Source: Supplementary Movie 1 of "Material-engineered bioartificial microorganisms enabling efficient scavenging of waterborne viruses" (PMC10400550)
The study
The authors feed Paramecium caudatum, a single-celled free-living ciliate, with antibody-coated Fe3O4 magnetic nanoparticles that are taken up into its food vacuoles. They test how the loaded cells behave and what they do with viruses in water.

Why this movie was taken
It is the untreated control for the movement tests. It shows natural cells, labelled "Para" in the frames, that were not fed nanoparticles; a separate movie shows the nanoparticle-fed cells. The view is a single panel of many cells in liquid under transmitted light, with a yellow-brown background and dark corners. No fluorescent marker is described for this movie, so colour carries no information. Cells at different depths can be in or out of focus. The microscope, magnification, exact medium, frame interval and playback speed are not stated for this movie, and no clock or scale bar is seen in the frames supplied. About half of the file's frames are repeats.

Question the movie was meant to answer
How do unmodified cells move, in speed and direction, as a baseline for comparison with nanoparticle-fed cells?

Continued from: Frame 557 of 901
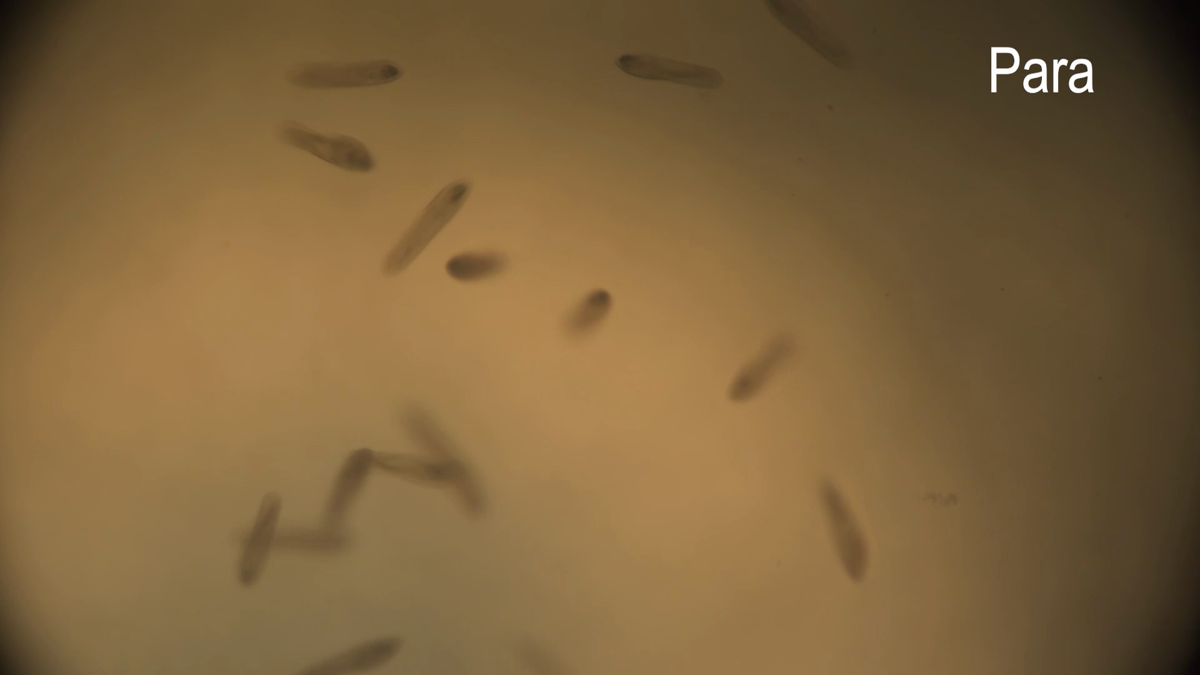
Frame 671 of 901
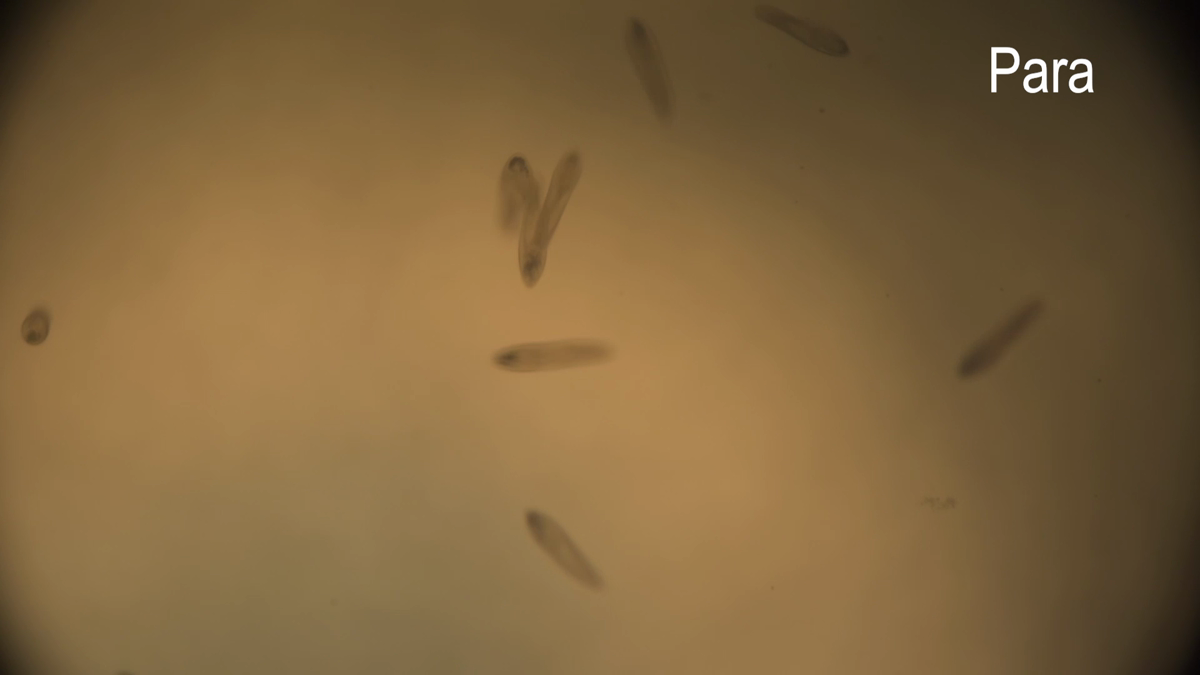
The cells keep a steady cruising beat until separate avoiding reactions break it. One thin cell crosses from below toward the upper left, covering close to two body lengths per sampled step. Near the left edge it stalls and swings its front through roughly a right angle to the lower left, creeps on, and ends nearly end-on. No neighbour touches it, so Ca2+ entry may be spontaneous, though backing is not resolved.

A lower central cell shows a fuller sequence: it tips to a round outline, re-extends with its dark rear reversed almost on the spot, and probably then runs upward through the crowd at cruising pace. This fits a restored rearward beat as ciliary Ca2+ falls. Another cell holds a straight course to the upper right with a similar step length, suggesting a shared cruising speed.

The lower-left group has dispersed and fewer cells remain in view, while a few meet again in the upper centre. This further favours crossing traffic over lasting aggregation, although the cells may simply have left the imaged depth.

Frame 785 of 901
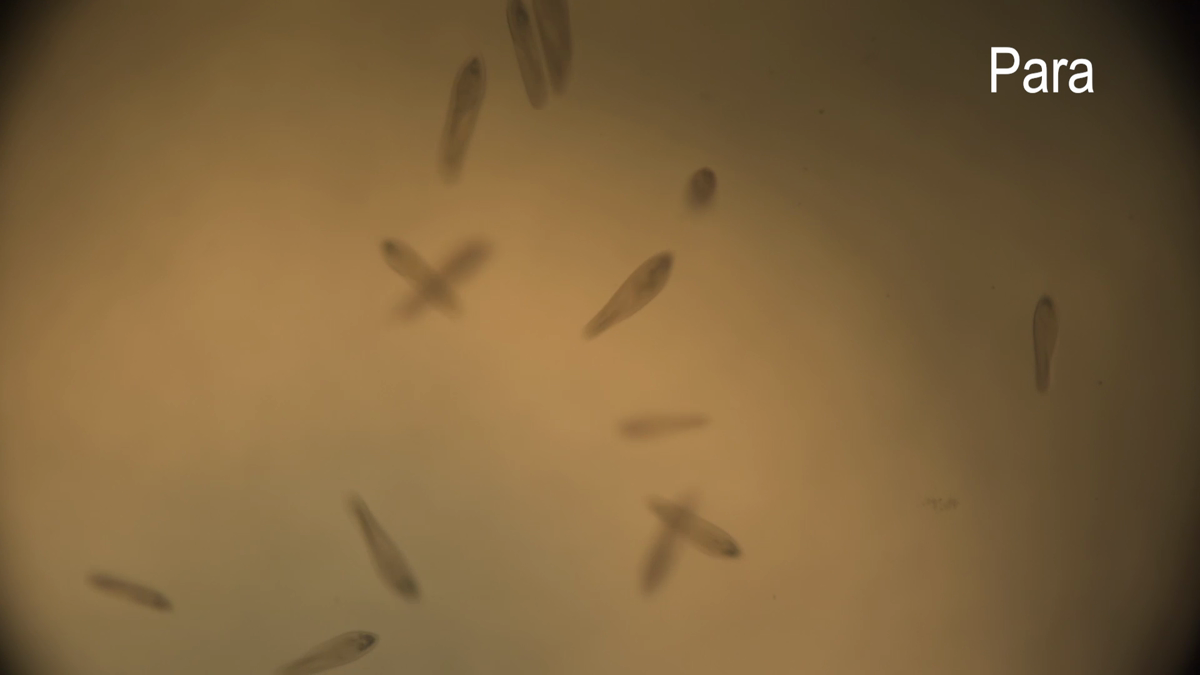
The Paramecium cells disperse by forward ciliary thrust, then new arrivals refill the field. The upper-central group leaves and its area is briefly almost empty, before cells with mixed headings come in from the edges. A lasting aggregate held by a fixed attractant should not empty this way, so crossing traffic is now the better explanation.

One central cell makes two avoiding reactions. It stops a rightward run, backs more than half a body length toward its dark rear, swings its front clockwise past straight down and runs lower-left beside a neighbour. It then shortens, backs nearly a body length, swings on to face left and runs about a length that way. This fits two separate rounds of ciliary Ca2+ entry and clearance. Its neighbour runs on undisturbed, so no shared stimulus is needed.

Cruising elsewhere is steady: a blurred cell runs rightward across the lower field at a similar defocus, covering about two body lengths per sampled step. The lone right-hand cell enters from the top, slows sharply and swings its front toward the right, then back to straight down. A weak Ca2+-driven change of beat is likely, although a wide helical path could contribute; no backing is resolved. Crossed pairs at the end include sharp and blurred cells, so overlap need not mean contact.

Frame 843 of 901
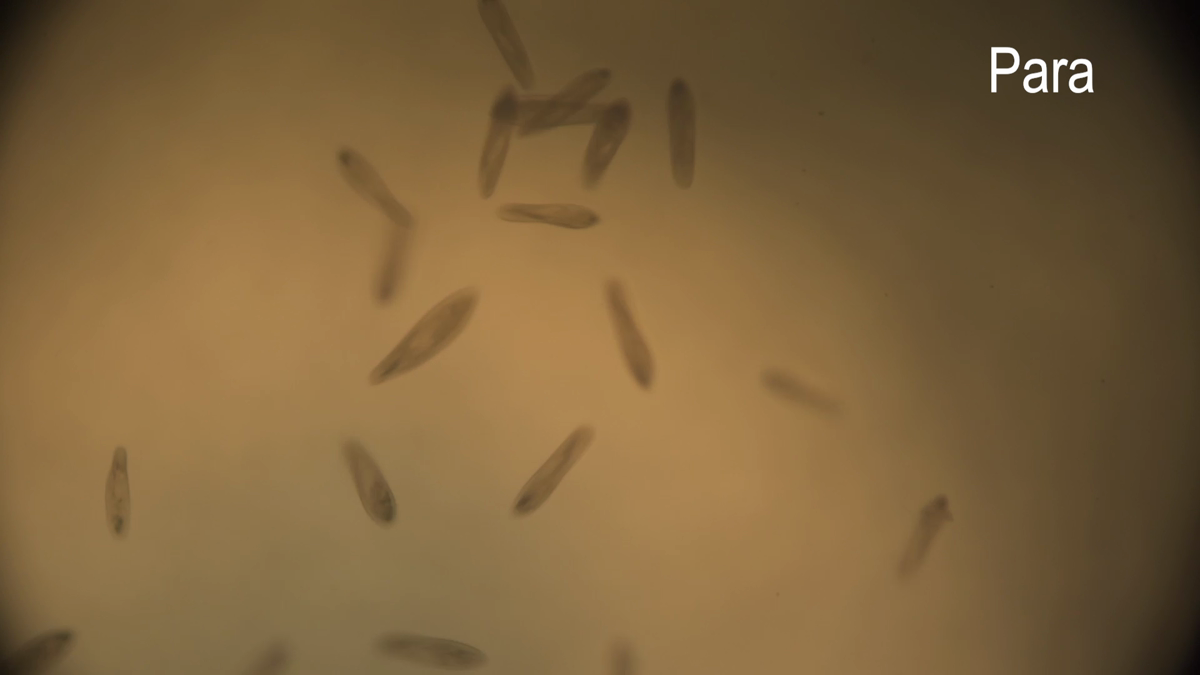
Paramecium cells again show both parts of the baseline. One that was nearly end-on beside the upper crowd re-extends, then swings its front from lower right through down to left around a slow-moving dark rear. It then runs left, about one body length in the last step. This fits uneven ciliary beating ending as Ca2+ is cleared. The lone right-hand cell's front again swings right, then past straight down, before it runs lower-left.

Others keep cruising. The two cells crossed at left-centre separate without deflection: one runs lower-left into focus, the other down-right until badly blurred, so they were changing depth. Another curves from upper-left to lower-left without backing. A broad cell swings from lower right to lower left, then runs more than a body length narrow end first. Dark granules lie near that narrow end, but this is probably forward swimming, because the rear is the larger end in Paramecium (PMC8208649).

The upper crowd re-forms with mixed headings. Its earlier emptying argues against lasting aggregation, but repeated return leaves a weak local cue or turning-related delay possible.

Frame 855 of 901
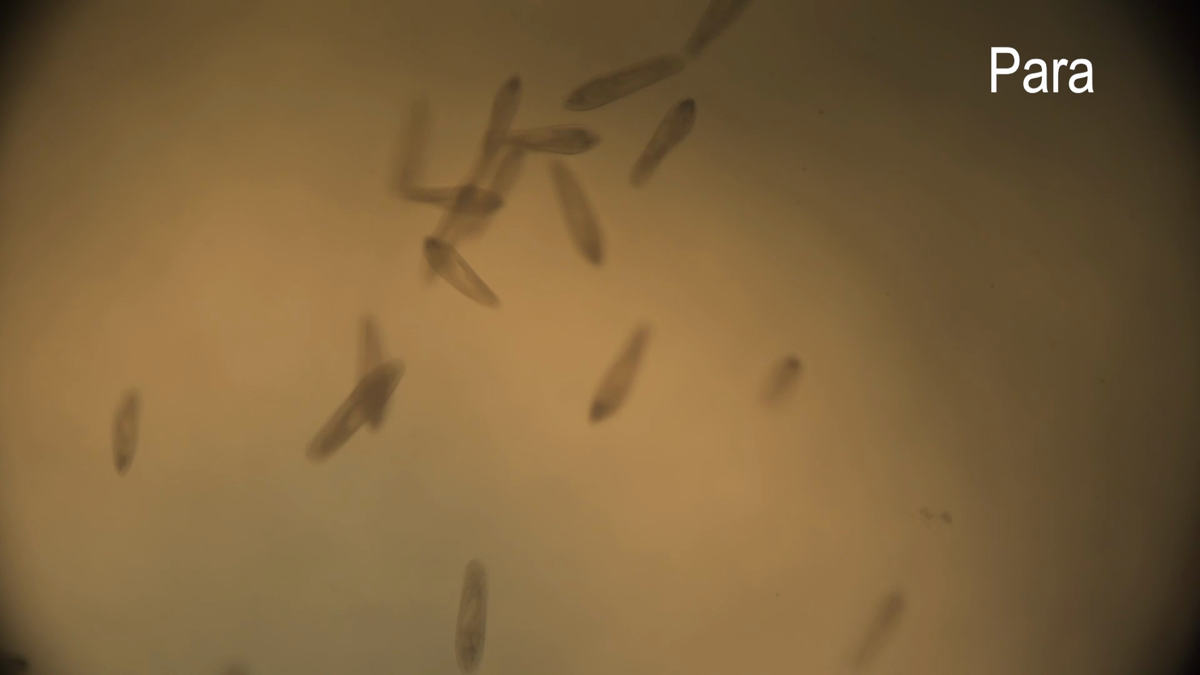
The cells keep cruising around and through the upper crowd while a few are caught reorienting. Two central cells, the leftward crowd cell and the lower-right-bound cell beside it each travel roughly one body length, dark rears trailing. Such similar steps suggest a common cruising beat at resting voltage.

In the crowd, one cell swings its front from lower left to left around a slow-moving dark rear, while its right-hand neighbour turns less. Near the lower edge, another turns through about a right angle with little net travel. The isolated blurred right-hand cell shortens, then tilts the other way, probably turning through the focal axis. Uneven beating after Ca2+ entry could drive these pivots, but no backing is seen.

The broad cell continues steadily narrow end first, passing an upward runner without deflection, so they probably differ in depth. Its steady course on an unchanged heading fits forward swimming rather than a brief reversal.

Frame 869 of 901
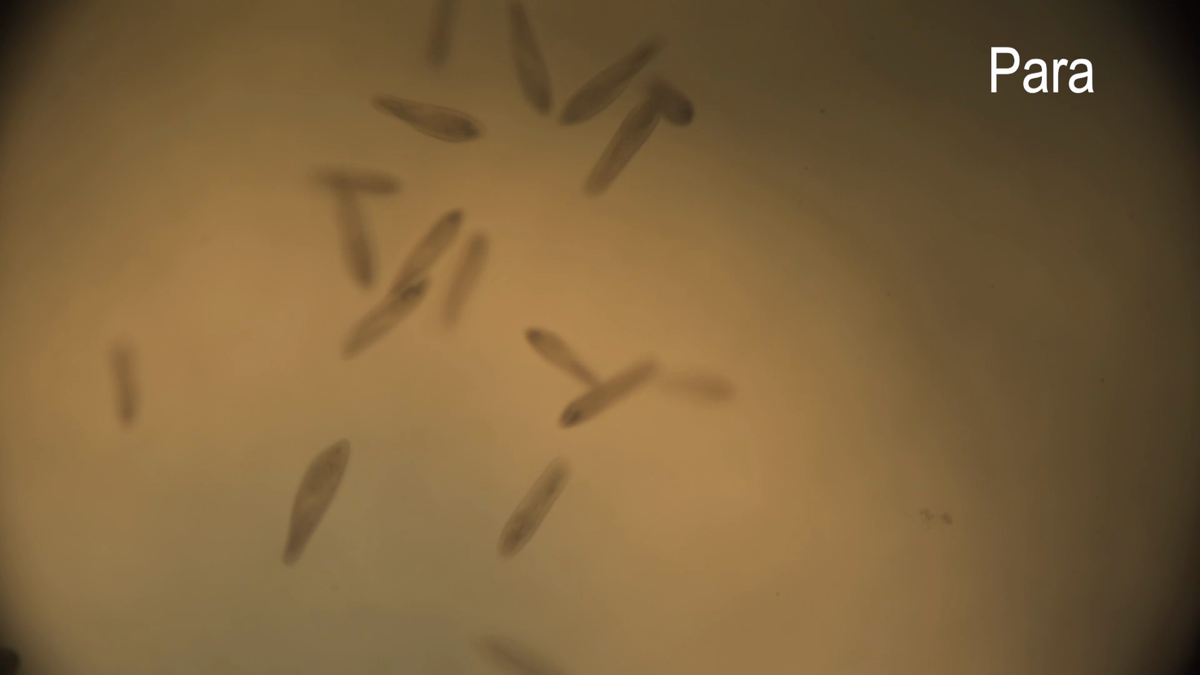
Two cells now show clear ciliary reversal. The cell right of centre first runs to the upper right, dark rear trailing, then backs more than half a body length while its front swings rightward. A top cell likewise advances and backs about half a length. Ca2+ entry could drive both. The top cell reverses near a crossing neighbour, so a bump is possible, but the other begins backing before its approaching neighbour overlaps it, favouring a spontaneous trigger.

Near the top, another cell pivots around its dark rear, its front passing through the focal axis from lower left to upper left. The isolated right-hand cell re-extends and runs nearly a body length left, suggesting recovery.

Most others keep cruising, thinning the upper crowd. The broad cell also persists narrow end first for nearly a body length, as forward cruisers do.

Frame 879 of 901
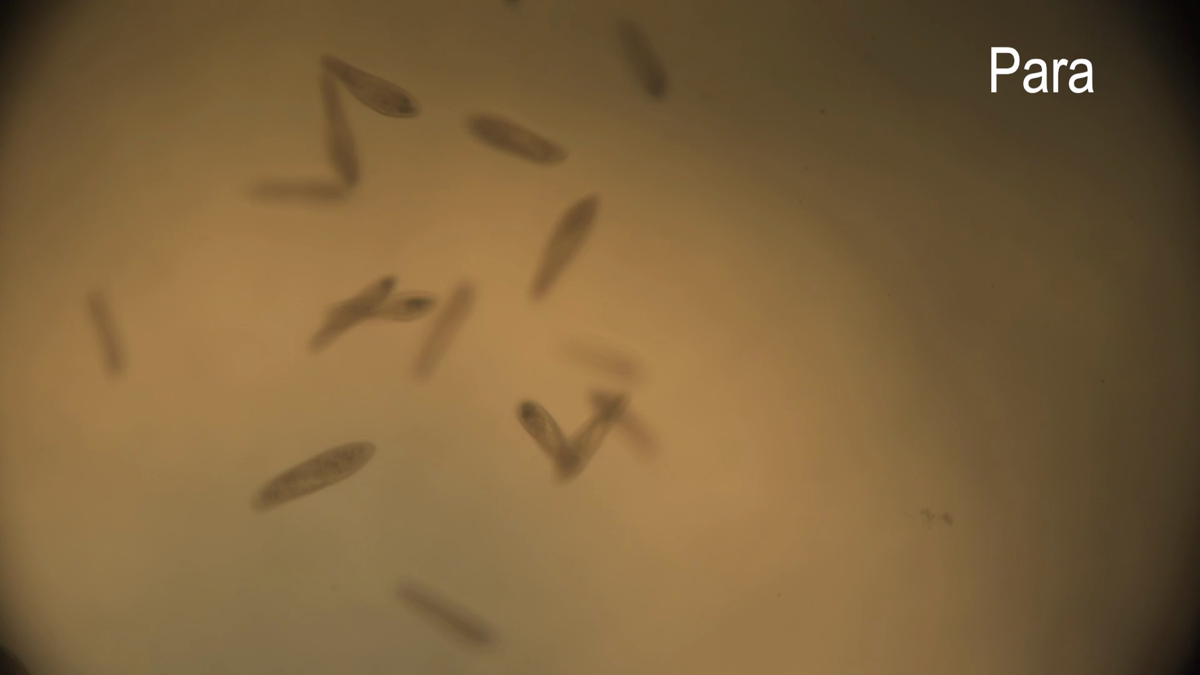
Several cells enter the pivot that follows ciliary reversal, as expected while Ca2+ clears unevenly and beating directions are mixed. The right-of-centre cell that was backing now swings its front clockwise through about a right angle, from upper right to lower right, while its dark rear shifts less than half a body length. The top cell that backed also swings its front clockwise by about 60°, but still slips rearward about a body length, so turning can begin before reversal ends.

The broad cell stops its run and swings its narrow end leftward around a nearly stationary wide end. Other cells pivot around the rear, so this supports the narrow end as its front.

Recovery shows near the top: the cell that had pivoted to the upper left now runs that way, dark rear trailing. Cruisers keep covering roughly a body length, two crossing the right-of-centre cell without obvious deflection; one blurs, so it is probably changing depth.

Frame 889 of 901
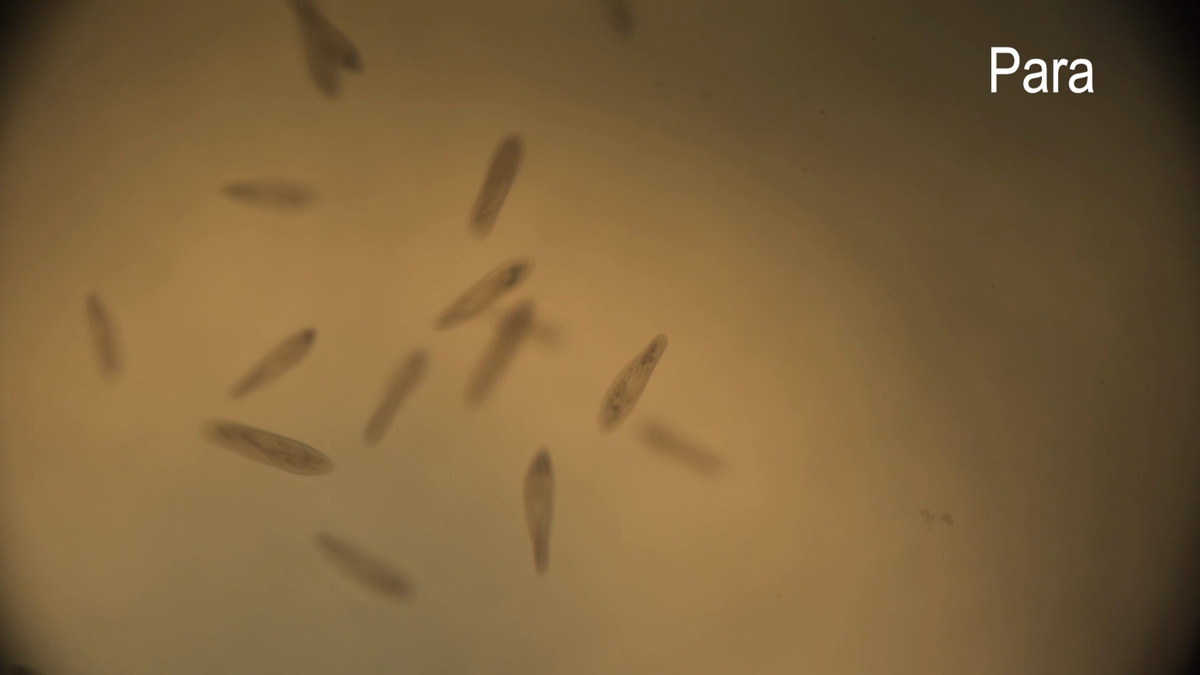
The right-of-centre cell now completes its avoiding reaction. Its front swings from lower right to straight down while its outline lengthens, as it levels out of a tilt, and it then moves downward about half a body length. Run, reversal, pivot and new run have turned it from upper right to downward, as expected when ciliary Ca2+ is cleared and the rearward beat returns.

The top cell has stopped backing and swings a further right angle or so, to lower left, with little net travel, so its beat is probably still uneven.

A central crowd cell now reverses, dark rear leading for much of a body length while its front veers from left to lower left. It began overlapping a neighbour that ran on undeflected, so a bump is possible but unproven.

The broad cell's narrow end swings from lower left to upper left as it creeps leftward. Surrounding cruisers still cover up to about one body length on varied headings, so reactions remain individual.

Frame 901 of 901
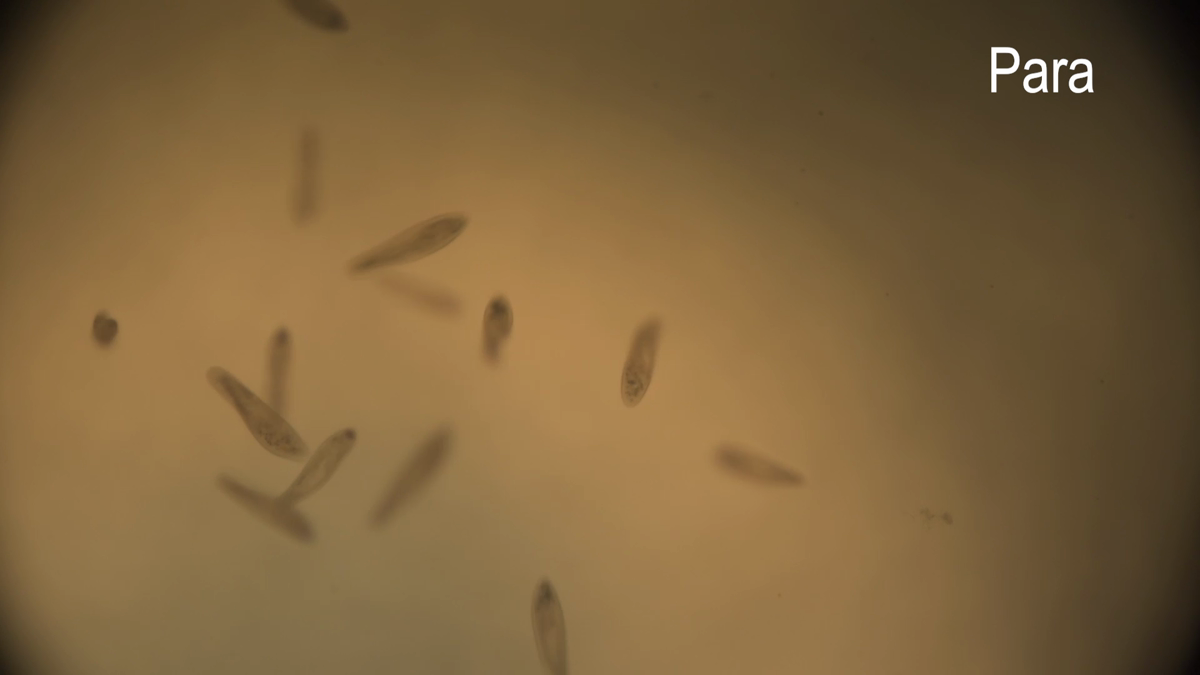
Recovery and fresh pivots run side by side to the end. The cell that completed its avoiding reaction now cruises down and partly out of view, covering about a body length, dark rear trailing, so its rearward beat is restored. The top cell, earlier turning on the spot, now advances nearly as far while its front veers further left, as expected when ciliary Ca2+ clears.

The crowd cell that had reversed stops backing. Its front swings from lower left to straight down and its outline shortens, so it is tipping in depth, probably with uneven beating. The broad cell keeps pivoting upward with little travel. A blurred upper-left cell turns through about a right angle, and the leftmost cell goes nearly end-on; neither shows backing.

Other cells cruise about one body length on unrelated headings. The natural baseline is therefore steady runs broken by individual, unsynchronised reorientations, with no shared direction; without a time base, absolute speed remains unknown.

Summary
Each Paramecium caudatum swims by ciliary thrust. From other work, membrane voltage steers it: near rest, cilia beat rearward, while depolarisation lets Ca2+ into the cilia and reverses the beat until Ca2+ is cleared. Ca2+ and voltage are inferred here, not imaged. Throughout the movie the cells made long, nearly straight runs on mixed headings, usually with the darker tip trailing. From the first interval (frames 1–113) onward, individual cells broke these runs with avoiding reactions: they stalled or backed, swung the front around a slow-moving rear, then ran on a new heading. These recurred to the end while neighbours kept cruising. One central cell reversed three times in frames 283–397, and another completed two full sequences in frames 671–785; the sequence of run, reversal, pivot and new run is also clear at frames 869–901. By frame 671 the lower-left group had dispersed, and by frame 785 the upper-central area had emptied and refilled, favouring crossing traffic over lasting aggregation. Cells changed depth throughout, so some turns and steps were foreshortened.

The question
The movie answers this partly. Direction is clear: unmodified cells swim on mixed headings with no lasting shared direction (frames 1, 267, 557, 901), and straight runs are broken by individual, unsynchronised turns from beginning to end (frames 1–113, 203–283, 397–557, 869–901). The debris fleck drifts little, so the cells propel themselves. Speed is only relative: sharp cells on straight runs typically cover about one body length every 11–13 frames of the file, with similar values throughout, while reacting cells stall or back up by up to one or one and a half lengths. From other work, typical swimming speed is about 1 mm/s (PMC8208649), but without a time base or scale, and with movement in depth, this movie cannot test that. The nanoparticle-fed cells are not shown, so no comparison is possible here.

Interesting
1. Reversal and pivot vary independently: one cell backs without turning (frame 557), another swings its front and resumes its course before later backing (frame 489). Ca2+ entry may be graded; other work describes graded avoiding reactions, with backing time following the depolarisation (PMC8208649). The behaviour is fairly certain, though brief backing could be missed; the mechanism in these cells is a guess. Fast imaging with a Ca2+ indicator, and mutants lacking ciliary Ca2+ current, would test it.

2. Isolated cells reorient (frames 521, 671), one central cell reverses repeatedly with no neighbour overlapping it at each start (frames 283–397), and one begins backing before a neighbour overlaps it (frame 869). Contact is therefore not always needed. Spontaneous depolarisation is possible, but confidence is limited: other work ties turning more to sensory input than to a spontaneous rate (PMC8208649), and unseen contacts or chemical cues remain possible. Tracking cells in 3D at different densities would show whether turning rate depends on encounters.

3. The upper crowd empties (frame 785) and re-forms (frames 843–855). Turning may delay departure, or a weak cue such as local CO2, light or warmth may raise turning there. Confidence is low, since chance crossings could suffice. Residence times could be compared with simulated random traffic, then again after changing the illumination or mixing the medium.

